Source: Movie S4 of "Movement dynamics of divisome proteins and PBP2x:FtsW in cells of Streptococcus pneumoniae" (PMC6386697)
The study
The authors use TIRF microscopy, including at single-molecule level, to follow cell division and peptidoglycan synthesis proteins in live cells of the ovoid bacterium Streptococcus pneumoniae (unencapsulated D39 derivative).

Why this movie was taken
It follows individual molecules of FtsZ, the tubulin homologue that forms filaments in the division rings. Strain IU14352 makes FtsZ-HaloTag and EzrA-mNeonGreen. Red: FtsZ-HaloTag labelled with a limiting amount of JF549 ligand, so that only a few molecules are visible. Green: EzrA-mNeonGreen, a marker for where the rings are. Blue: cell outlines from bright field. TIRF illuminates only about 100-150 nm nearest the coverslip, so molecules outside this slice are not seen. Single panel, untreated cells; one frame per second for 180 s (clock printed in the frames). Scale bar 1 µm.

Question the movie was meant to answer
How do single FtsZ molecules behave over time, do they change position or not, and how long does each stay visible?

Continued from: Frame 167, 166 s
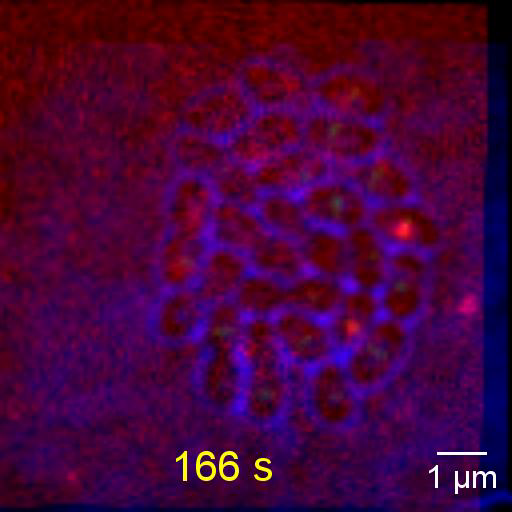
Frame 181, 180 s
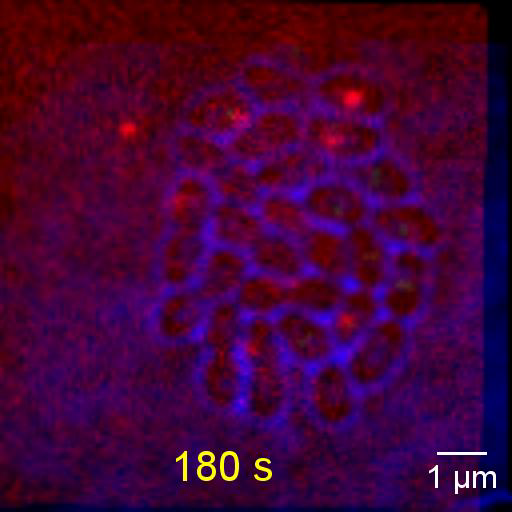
FtsZ subunits are still turning over in place as the movie ends. The right-edge FtsZ, seen from 158 s, holds its site through 168 s and is gone by 171 s, through release or bleaching; carried at 30 nm/s, it would have moved about 300 nm. A left-central cell completes a short stay of about 5 s, from 169 to 173 s, at a fixed site. A lower cell's FtsZ, strong from 171 s, stays within about 0.1 µm as it weakens after 175 s, though its ring is hard to assign because EzrA is so dim. In the cell below the upper-right one, FtsZ appears beside EzrA by 173 s and remains to 180 s.

The lower-right FtsZ is absent from 168 to 175 s, then reappears by 178 s about 0.15 µm away, so blinking or a new capture is possible. Strong upper-cell signals at 175 and 180 s resemble stray dye outside the colony.

Overall, bound FtsZ mostly stays put for seconds to tens of seconds. That fits treadmilling by subunit exchange, but the movie does not show filaments advancing.

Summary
Pneumococci build division rings from short, membrane-tethered FtsZ filaments, which organise septal and peripheral peptidoglycan synthesis. EzrA marks these rings as bands that hold their positions, so individual FtsZ subunits can be judged against them. Throughout the movie, FtsZ appeared in rings, stayed at a site and disappeared, often within one frame, while other rings gained it. Some stays lasted a few seconds, such as the topmost ring's at 36–39 s and 69–71 s. Others lasted far longer: a lower-central ring held FtsZ from 34 to 64 s, a right-central ring from 41 to 89 s, a right-edge ring from 85 to 118 s, and the lower half of the dividing left-edge cell from 106 to 154 s. Most one-step appearances are probably captures, and each loss is release or bleaching. In the first 15 s, however, many rings brightened together as the dark background lifted, so that early spread is partly display. Other work in pneumococcus reports FtsZ filaments treadmilling with EzrA and FtsA at about 30 nm/s in nascent and equatorial rings, and explains stationary single FtsZ molecules by subunit exchange [PMC8687745]. By 180 s EzrA was very dim and few FtsZ molecules remained visible, probably through bleaching.

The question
Bound FtsZ mostly does not change position. The movie answers this fairly clearly for long stays: over 34–64, 41–89, 85–118 and 106–154 s, FtsZ kept its site with drifts of about 2 nm/s or less, whereas a subunit carried at 30 nm/s would have travelled about 0.9–1.4 µm. In the companion movie of single FtsW molecules, most of those followed moved at about 15 nm/s, so motion of that kind would have shown. Jumps of 0.2–0.4 µm within 1–2 s (39, 66 and 70 s) more likely reflect replacement or rebinding. One FtsZ, at 38–50 s, may have slid.

The duration question is answered only partly. FtsZ stayed visible from about 1 to 48 s; after the display settled, half of the appearances lasting at least 3 s had ended within about 7 s and nine-tenths within about 18 s. Bleaching shortens stays, hidden replacement lengthens them, and stray dye mimics brief ones. Treadmilling itself is not shown, because whole filaments are not visible.

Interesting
1. FtsZ stays differ widely even among neighbouring rings, and two reached 48 s, whereas FtsZ subunits in *B. subtilis* septa last about 8 s on average [PMC10994842]. Stabilised filaments may coexist with dynamic ones, or hidden replacement may join several stays. Confidence is low. Many bleaching-corrected dwell times at sparser labelling, sorted by ring maturity and compared with a GTPase-defective FtsZ, could test this.

2. FtsZ in the lower-left corner cell shifted steadily by about 0.2 µm along its arc from 38 to 50 s, at roughly 16 nm/s, while neighbouring rings' FtsZ stayed still. A whole filament might have slid with its subunits, or two bound molecules might have changed brightness in turn. Confidence is low. Faster imaging with two dye colours at sparser labelling would separate these.

3. FtsZ sat about 0.35 µm off the EzrA band in the upper-right cell, intermittently from 56 to 62 s, and lay nearer the band at 63 s; several elongated cells carried three EzrA bands at the start. In pneumococcus, MapZ guides nascent FtsZ filaments from the septum to the daughter equators [PMC8687745]. Small filaments beside mature rings might help to seed daughter rings. The bands are clear, but the link is a guess. Longer imaging of densely labelled FtsZ with MapZ, with and without MapZ deletion, plus a free-dye control, could test it.

